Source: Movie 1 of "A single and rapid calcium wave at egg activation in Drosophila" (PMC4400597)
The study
The authors dissect mature (stage 14) Drosophila oocytes, apply different solutions, drugs or pressure, and image intracellular calcium to learn whether and how it changes at egg activation.

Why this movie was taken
It is part of the basic description of calcium in oocytes treated with standard hypotonic activation buffer ex vivo. The germ line expresses UAS-myrGCaMP5, a calcium sensor targeted to the inner leaflet of the plasma membrane (shown in grey, brighter when calcium rises). There is one panel, showing one oocyte; the dorsal appendages, at the left, are autofluorescent, as are yolk granules. Each frame is a maximum projection of a confocal z stack spanning about 41 µm. If this is Movie 1, each stack took about 33 s and the observation lasted about 90 min. No clock or scale bar is visible in the frames supplied.

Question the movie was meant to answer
Does intracellular calcium change after activation buffer is added and, if so, where, when and in what pattern?

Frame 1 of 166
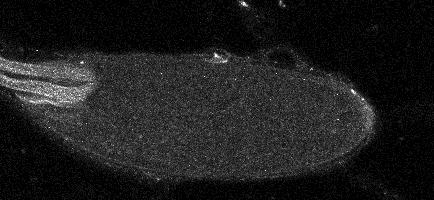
This is a mature Drosophila oocyte, a single giant yolk-filled cell inside its vitelline membrane and chorion. The dorsal appendages, bright from autofluorescence, mark its anterior end, and the rounded posterior pole lies opposite. From other work, a stage 14 oocyte waits in metaphase of meiosis I with its maternal mRNAs stored. Ovulation activates it without any need for sperm: the egg is squeezed and takes up fluid in the oviduct, then completes meiosis, hardens its coverings and changes which maternal mRNAs it translates. Calcium signalling through calmodulin and calcineurin is needed for this. Hypotonic activation buffer replaces the oviduct by swelling the cell, and the experiment asks whether that swelling raises calcium, and where the rise begins.

At this moment the oocyte appears to be at rest. The myrGCaMP5 signal is low and even from anterior to posterior, with no front or focus of high calcium, and some of this faint glow must be yolk autofluorescence. The posterior margin is slightly brighter, with a few small spots. That could be a local calcium elevation, but one frame cannot separate it from the egg coverings seen edge-on or adhering tissue. The bright patch on the flank is probably leftover follicular material. The frame does not show whether buffer has already arrived.

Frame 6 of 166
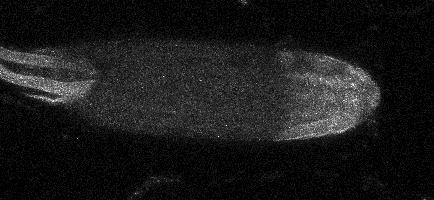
The oocyte has started a calcium wave at its posterior pole, and it is advancing toward the anterior. For the first frames the cell stayed at rest; its outline then shifted abruptly, probably because buffer addition moved it or changed the focal level, so the narrower profile does not measure volume. A faint posterior cap of raised myrGCaMP5 signal appeared, and within two further frames, about a minute at the stated stack interval, it spread over roughly the posterior third. The anterior stays low, and the leading edge is fairly abrupt, which favours regenerative spread over a uniform leak or simple diffusion. The region behind it remains high.

In other work, Drosophila activation needs calcium entry through the TRPM channel and, for propagation, the IP3 receptor (PMC7252351). Here, swelling probably opens mechanosensitive entry at the pole, and store release relays it. Streaks within the cap may be membrane folds. The steady posterior spots seen earlier were not yet a growing rise.

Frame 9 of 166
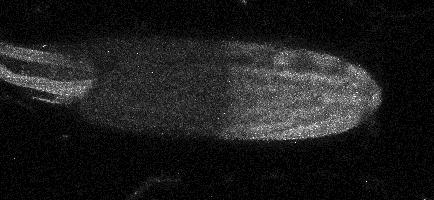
The oocyte is carrying its calcium wave onward as a single front, which has now reached about the midpoint of the cell. The front gained similar ground in each stack, with perhaps a smaller last step. Assuming a typical egg length of about 0.5 mm and the stated interval, that is roughly 1 µm/s, somewhat below the 1.6 to 1.9 µm/s averages reported for waves in other activated oocytes (PMC7252351). Diffusion from the pole alone should slow and blur markedly; this front stays fairly sharp, so each stretch of cortex is probably triggering the next, plausibly through IP3 receptor release.

Cortex already crossed stays high right back to the pole, so stores and entry still outpace calcium removal. No separate focus appears in the anterior half, although buffer probably bathes it too, suggesting that swelling alone has not yet triggered it. The lengthwise streaks extend forward with the front, consistent with reporter-bearing membrane folds. myrGCaMP5 reports calcium beneath the membrane, not in the deep yolk.

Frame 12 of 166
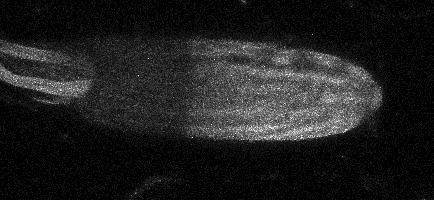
The oocyte keeps relaying its calcium wave anteriorly: the front has moved from about the midpoint to nearly two thirds of the way from the posterior pole. On the same assumed egg length and stack interval, that is roughly 0.6 to 0.7 µm/s, slower than before, so the slight slowing I suspected now looks real. The cortex ahead may be less excitable, with less IP3 or fewer primed release channels, or the posterior stimulus may be contributing less; these frames cannot separate those.

The front still crosses the whole width of the cell, so both flanks are recruited almost together. Newly crossed cortex shows a weaker myrGCaMP5 rise than the posterior half, and the edge looks less crisp; either its calcium is still climbing or the response is shrinking with distance. Uneven membrane folding could add to this. The posterior cortex remains elevated, with no clear recovery behind the front, and the anterior third is still at rest with no focus of its own.

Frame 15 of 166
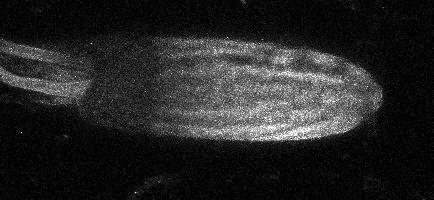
The oocyte is still relaying its calcium wave toward the anterior, with the front about three quarters of the way from the posterior pole and moving at roughly 0.5 to 0.6 µm/s on the same assumptions. In the latest stack a separate patch of raised myrGCaMP5 signal appears at the anterior end, between the bases of the dorsal appendages, while the cortex between it and the front is still at rest. The free appendage shafts do not brighten, so this is probably germline calcium rather than eggshell autofluorescence. It looks like an anterior start of its own, although a wave arriving around the unseen side could also surface there.

Cortex that was already raised is climbing again. The posterior third, nearly flat for some four stacks, brightened by over a quarter, nearest the pole first and then toward mid-cell. That points to a further phase of release or entry spreading forward behind the front, besides the slow build-up in newly crossed cortex. The posterior shows no clear recovery, and the cell's outline barely changes, so no visible deformation travels with the front.

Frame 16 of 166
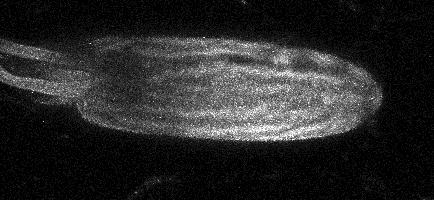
The oocyte's anterior end is joining the calcium rise from its own side, ending the pattern of one even front. The patch seen one stack ago between the dorsal appendage bases is now continuous with raised myrGCaMP5 signal around the anterior margin and along both flanks, where it runs into the posterior front. The facing surface between them stays low, and the posterior front there has advanced by about a usual step. On the same assumptions, a wave running from that front along the flanks would need roughly 3 to 4 µm/s. Two waves closing from both ends would each need about half that, near the average speed reported for other activated oocytes (PMC7252351).

A second rise starting at the anterior is therefore the likelier reading, and another oocyte of this series given the same buffer shows an anterior rise that meets the posterior wave. Swelling may have finally opened calcium entry there, or the anterior cortex may have reached its release threshold late. A wave arriving around the unseen side remains possible. The anterior rise is still weaker than the posterior one, which has stopped climbing.

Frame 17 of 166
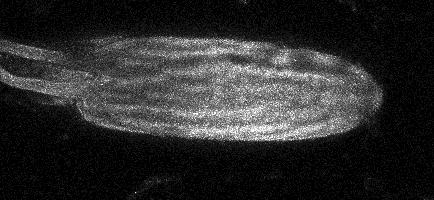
The oocyte has now brought almost its entire visible cortex into the calcium rise. The quiet gap on the anterior facing surface filled within one stack, with myrGCaMP5 signal rising along lengthwise streaks from the old front to the appendage base. The gap was roughly 65 µm on the assumed egg length, so the posterior front alone would have needed about 2 µm/s. Two fronts closing from both ends would each need about half that, nearer the wave's own earlier pace.

This fits two waves meeting, but the fill was too quick to show the second front travelling or a meeting line. Near-simultaneous release across cortex already close to threshold, perhaps primed by calcium from both sides, fits equally well. The streaks probably mark reporter-rich membrane folds that become visible as calcium rises, not separate calcium paths. The anterior is still dimmer than the posterior half, so its rise may be unfinished or smaller. The posterior third has begun to dim slightly while cortex ahead of it still brightens, which may be the first sign of recovery there.

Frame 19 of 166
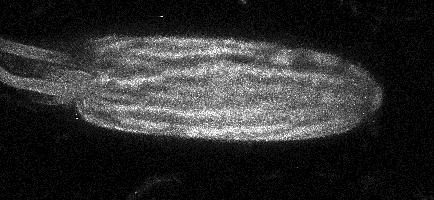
The oocyte now has calcium raised along its whole visible cortex, and the balance is tipping from posterior to anterior. Over two stacks the anterior third kept brightening, most clearly along its lengthwise folds, and it is closing on the mid-cell level. The dim anterior in the last note was therefore largely an unfinished rise. No new front or meeting line appears, so release and entry are probably still outpacing removal there, as in the slow build-up behind the earlier front.

The posterior third has kept dimming in both stacks and has lost about a quarter of its rise, while mid-cell cortex stays high. Bleaching or a general drop in detection should not spare the brightening anterior, and the steady outline argues against a large focus shift. This confirms recovery that began about six minutes after the local rise at the stated interval: pumps returning calcium to stores or out of the cell as posterior release or entry wanes.

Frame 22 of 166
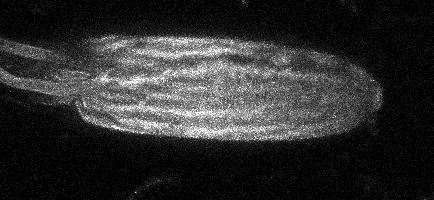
The oocyte is clearing calcium from its posterior half while its anterior is still loading. Over three more stacks, about 100 s at the stated interval, myrGCaMP5 signal kept falling from the pole to about mid-cell, while the anterior part and its lengthwise folds rose further. The decline grades smoothly into mid-cell with no sharp trailing edge and is slower than the rise at the original front. That fits gradual removal by pumps such as SERCA as local entry and release wane, rather than a regenerative switch-off.

The first cortex to rise is the first to recover, as expected if each region has a limited period of rising calcium. A spatial difference in removal would look similar until the anterior recovers. Opposite changes at the two ends rule out bleaching or a general loss of detection as the main cause. The small spots at the posterior rim persist while the cortex around them fades, making egg covering or adhering material more likely than a local calcium source.

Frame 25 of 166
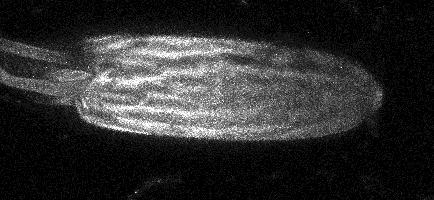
The oocyte is extending calcium recovery from its posterior half toward the anterior, where calcium is still climbing. Over these three stacks, myrGCaMP5 signal fell gradually up to just anterior of mid-cell, while it rose throughout the anterior two fifths, including the folds and the cortex beneath the appendage base. That contrast makes bleaching or a general focal loss an unlikely cause of the posterior decline.

The wave crossed mid-cell around frame 9, and cortex there turned from rising to falling around frames 19 to 20, after about six minutes at the stated interval, as at the posterior. This favours a similar limited period of rising calcium in each region, perhaps ending as release channels inactivate, stores run down or entry wanes while pumps continue. If so, the anterior, which joined at frames 15 to 17, should turn within a few stacks; if it keeps rising much longer, its removal or entry probably differs. The decline remains graded, with no sharp trailing edge and no second rise.

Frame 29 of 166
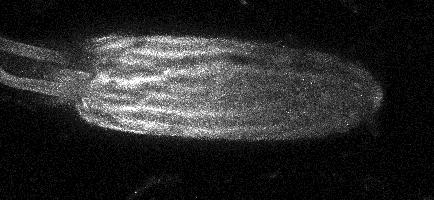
The oocyte has passed its calcium peak everywhere, and removal now outpaces release and entry over the whole visible cortex. In the first two of these four stacks myrGCaMP5 signal still crept up in the anterior folds; in the last two it turned and began to fall there, while the posterior half and both flanks kept clearing. The free shafts of the dorsal appendages changed little, so detection loss is an unlikely cause. Signal at the appendage base rises and falls with the anterior cortex and is probably mostly cortex showing beneath it.

The anterior joined at frames 15 to 17 and turned at about frame 27, after some six minutes, close to the posterior and mid-cell values. Cortex about two thirds from the posterior pole, crossed at frame 12, took about seven. This strengthens the idea of a similar local period of rising calcium, timed from each region's own start rather than set by one signal to the whole cell. The anterior remains the brightest region because it peaked last, and the decline still shows no sharp trailing edge.

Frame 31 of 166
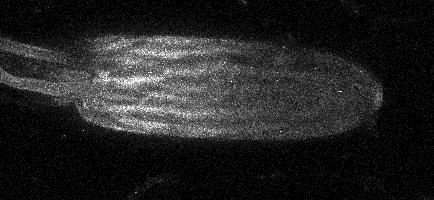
The oocyte is now clearing calcium quickly from its anterior half too. Over two stacks, about a minute, myrGCaMP5 signal fell in both steps along the anterior folds and flanks, from just anterior of mid-cell to the appendage base, and faster than in the previous two stacks. The free shafts of the dorsal appendages barely changed, so bleaching or a focal shift is an unlikely main cause. The folds keep their positions while dimming, which points to falling calcium beneath the membrane rather than membrane smoothing out.

The turn from rise to fall was slow, but the fall now gathers pace. Release and entry may have been shutting down gradually and left pumps working almost unopposed. Mid-cell cortex is falling just as fast, although it peaked earlier. The anterior still remains the highest region, and no second rise follows at the dim posterior.

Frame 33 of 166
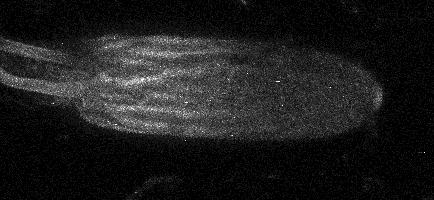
The oocyte keeps clearing calcium from its anterior half and mid-cell. Over two more stacks, about a minute, myrGCaMP5 signal dropped in both steps across the anterior folds, the cortex between them and both flanks, while the free shafts of the dorsal appendages held nearly steady. Crests and intervening cortex fade together and most folds stay in place, so removal is probably running throughout the anterior cortex rather than at particular sites.

The posterior third has changed much less and has now reached an even, dim level near rest, with much of the remaining glow perhaps yolk. Pumps there would have little excess calcium left to remove. The posterior end took longest to clear, about 15 minutes from its first rise, because its decline was early but gradual. The spots at the posterior rim stand out against quiet cortex, which further favours egg covering or adhering material. The anterior is still above the posterior, so recovery is incomplete, and no new rise has started about 16 minutes after onset.

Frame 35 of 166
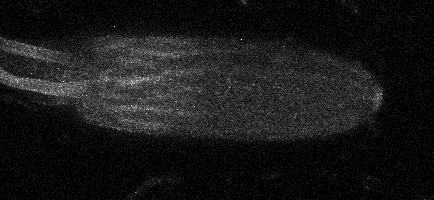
The oocyte is finishing calcium clearance from posterior to anterior. Over two more stacks, about a minute, myrGCaMP5 signal fell in both steps through the anterior half, and mid-cell reached the low plateau, so the region still clearly raised has shrunk to roughly the anterior third. The edge of cleared cortex moved forward by about a fifth of the cell, roughly 1.5 µm/s on the assumed egg length, which is faster than the original front late in its run. The last step of clearing may therefore be a more concerted shut-off than the gradual decline before it. The dorsal appendage shafts did not dim, so detection loss is still an unlikely cause.

The anterior margin and flanks rose just before the facing surface behind them, yet no clear recovery front spreads back from that end. Measured from half-rise to half-fall, each region was raised for a similar eight to nine minutes, so the late finish at the anterior mostly reflects its late start. The posterior third barely changes, and no second rise appears about 17 minutes after onset.

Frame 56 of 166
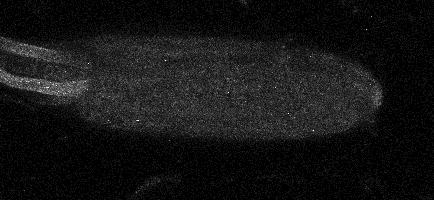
The oocyte has completed its calcium transient and settled into an even, low state. The anterior third, the last raised region, cleared within about two stacks, roughly a minute. The dorsal appendages stayed bright, so this is real loss of myrGCaMP5 signal. Pumps have probably restored low calcium beneath the membrane, with much of the remaining glow from yolk. Very faint lengthwise fold traces remain in their old places, so the membrane has probably stayed folded rather than smoothing out.

The anterior was raised for about 12 minutes in all and the posterior for about 15, so late clearing at the anterior does not mean slow removal there.

For about ten more minutes no second rise begins at either pole, although buffer is presumably still present. That indicates a single transient so far, unlike the repeated oscillations of mammalian eggs. Entry channels may have closed or inactivated, or IP3 receptors become refractory. The posterior rim spots persist, again arguing against a calcium source there.

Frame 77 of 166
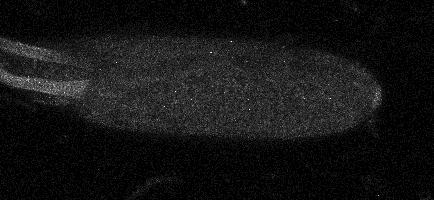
The oocyte stays at rest after its single calcium transient. For about another 11 minutes at the stated interval, myrGCaMP5 signal remains low and even from pole to pole, with no new cap, front or fold brightening. Isolated bright specks change place in every frame, so they are detector noise rather than local calcium release. The posterior rim stays steadily bright, and nothing spreads from it.

The cell has now been quiet for about 20 minutes since the anterior cleared, longer than the whole transient took. A second wave like the first would have been obvious, though a weak or very brief rise could be lost in the noise. The outline also holds steady, so any swelling has probably ended or is too small to see, leaving little fresh stretch to open entry channels. Spent stores or refractory release channels would look the same. From other work, calcineurin-dependent steps downstream carry activation onward, but this reporter does not show them.

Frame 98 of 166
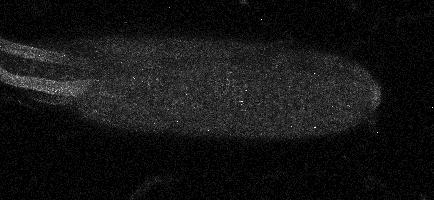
The oocyte remains at rest, with no second calcium rise over about another 11 to 12 minutes at the stated interval. The myrGCaMP5 signal stays low and even from pole to pole, and no cap, front or fold brightening appears. The posterior rim and dorsal appendages fade very slightly while the cortex stays flat. Neither follows a calcium pattern, so slow bleaching of autofluorescence is the likelier cause.

The quiet period since the anterior cleared is now about half an hour, which makes a slow repeating rhythm less likely. In many cells, stores refill and IP3 receptors recover within minutes, so temporary exhaustion alone is probably not enough to explain the silence. More likely the trigger has ended, through adaptation to swelling or closed entry channels, or activation has lastingly reduced excitability. A weak or brief local rise could still be missed.

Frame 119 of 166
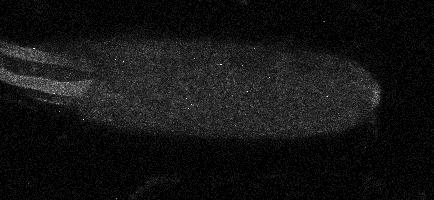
The oocyte did not visibly change: calcium beneath its membrane stayed low and even for about another 11 to 12 minutes at the stated interval, with no cap, front or fold brightening. The quiet period since the anterior cleared is now roughly 45 minutes, further weakening the case for a slow repeating rhythm.

Holding calcium low this long probably takes intact membrane and working pumps, because a damaged or dying egg would be expected to let calcium flood in and stay high. The nearly steady outline, with no sign of leaking contents, agrees. The movie does not test whether the cell could still respond, so a lost trigger and lasting refractoriness remain unseparated.

A thin margin of the dorsal appendages looks slightly crisper while the cortex stays flat. Appendages are eggshell secreted by follicle cells and carry no germline myrGCaMP5, so this is probably a small focal shift, not a calcium change.

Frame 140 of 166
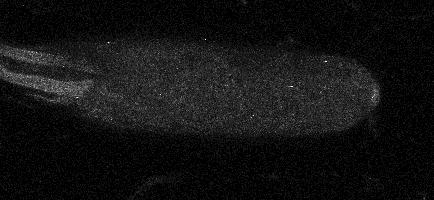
The oocyte has begun to flatten slightly at mid-cell, while calcium beneath its membrane stayed low and even from pole to pole for about another 11 to 12 minutes at the stated interval, with no cap, front or fold brightening. Mid-cell width fell gradually by a little under a tenth, mostly on the flank that first carried the follicular material, and the ends narrowed much less. That could be early water loss, local contraction or a small roll of the cell; one optical view cannot separate them. The quiet period since the anterior cleared is now about 55 minutes, about three times as long as the whole transient.

In other work on eggs activated in hypotonic buffer, many finish meiosis and start to make new protein such as Smaug within about 20 to 30 minutes (PMC5449181). If this egg activated normally, those steps probably ran on without a second large calcium rise, carried by lasting changes such as dephosphorylation and protein degradation set off by the first one. The movie shows neither meiosis nor translation, so it cannot confirm that, and myrGCaMP5 would miss weak or deep calcium signals.

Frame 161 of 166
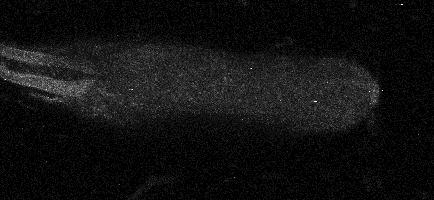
The oocyte is drawing in its middle while its calcium stays low. The slight mid-cell flattening deepened from the start of this interval and sped up in its second half, giving a shallow waist about 70 to 75% as wide as at the last note. Both flanks moved in, most of all the one opposite the flank that first carried the follicular material. The posterior pole and appendage base held their places, so this is not simple drift.

The cell is probably losing turgor and dimpling, for example as water leaves it or the bath concentrates by evaporation. Local cortical contraction, or a flank sinking below the imaged depth, would look similar. No leaking contents are visible, but the steady outline I earlier took as a sign of health no longer holds.

The myrGCaMP5 signal shows no cap, front or focus at the waist or poles, about 65 minutes after the anterior cleared. This inward bending therefore triggers no visible wave. That fits lasting refractoriness, but inward bending may not stretch the membrane as swelling does, so it is a weak test.

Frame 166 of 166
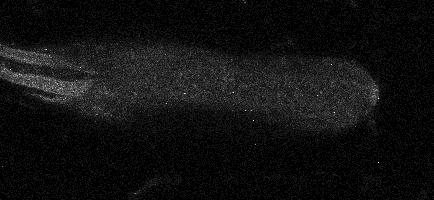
The oocyte is still drawing in at its waist while calcium beneath its membrane stays low. Over less than three minutes at the stated interval, the middle narrowed by roughly another tenth, again mostly on the same flank, while the posterior pole and appendage base held their places. This gradual, one-sided indentation fits continuing water loss and dimpling; local cortical contraction or a flank sinking below the imaged depth remains possible. The myrGCaMP5 signal shows no cap, front or focus at the waist, so there is no sign of calcium flooding in through a ruptured membrane there.

The movie therefore ends with one calcium transient, lasting about 18 minutes across the cell: a posterior wave, a rapid anterior completion that probably includes a second start, then recovery from posterior to anterior. About 70 quiet minutes followed. Activation buffer is thus followed by a single organised rise, but without an untreated oocyte here, the movie alone cannot prove that swelling caused it, or that activation was completed.

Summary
The mature Drosophila oocyte is a single cell awaiting activation. It appears to answer hypotonic buffer with one cell-wide calcium transient. After a short rest, myrGCaMP5 signal rose at the posterior pole at about 2 min (times use the stated 33 s interval). The front reached mid-cell by 5 min and three quarters of the length by 8 min, slowing from roughly 1 to 0.5 µm/s on an assumed 0.5 mm egg. A separate patch then rose at the anterior end, between the dorsal appendages, and the rest of the anterior joined within two more stacks, at about 8 to 9 min. Meanwhile the posterior cortex climbed a second time, from a plateau to its peak.

This spread favours regenerative release, probably through IP3 receptors after calcium entry at the pole, as other work supports (PMC7252351); the movie does not test those molecules. Calcium began to fall in the posterior third at about 8 min, at mid-cell at about 10 min and in the anterior at about 14 min, and was low everywhere by about 20 min, presumably through pumping. The cortex then stayed quiet for about 70 min. Over the last 25 min or so the oocyte's middle narrowed, slowly at first and clearly in the last 10 min, without a visible calcium rise.

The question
Yes, intracellular calcium changes. Frame 1 shows the oocyte at rest. The wave starts at the posterior pole (frames 4 to 6), moves anteriorly (frames 9 to 15), and is joined by an anterior rise (frames 15 to 17). Recovery runs posterior to anterior (from about frame 16 to frame 37), and nothing repeats through frame 166.

The movie answers whether, where and in what pattern clearly for this oocyte, but timing only partly: buffer addition is not marked. It cannot show that buffer caused the rise or that activation finished. Two other oocytes of the series given the same buffer also show a posterior wave and an anterior rise, but recover in different patterns. Deep calcium is poorly reported.

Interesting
First, the anterior probably started its own rise. A patch between the appendages rose at frame 15, one stack before the anterior margin and flanks, while cortex between it and the slow front was still at rest. Another oocyte of the series shows an anterior rise meeting the posterior wave. Confidence is fairly high, though a wave around the unseen side could look similar. Faster light-sheet imaging of all sides would test it.

Second, each region stayed raised for a similar time, about 8 to 9 min from half-rise to half-fall, even at the late-starting anterior. A local limit, such as receptor inactivation or store depletion, could set this. Confidence is moderate for this oocyte and low as a rule, because in another oocyte the centre recovered first, after a shorter rise. Local calcium uncaging and partial SERCA inhibition would test it.

Third, lengthwise folds seem to persist throughout. Faint traces lie in the same places before the anterior rise, at its peak and after recovery. If so, uniform tautness is unlikely to start or sustain the rise, and local stretch or another cue may matter. Confidence is moderate, because the traces are very weak when calcium is low. A calcium-insensitive membrane marker imaged beside GCaMP, with varied osmolarity, would test it.

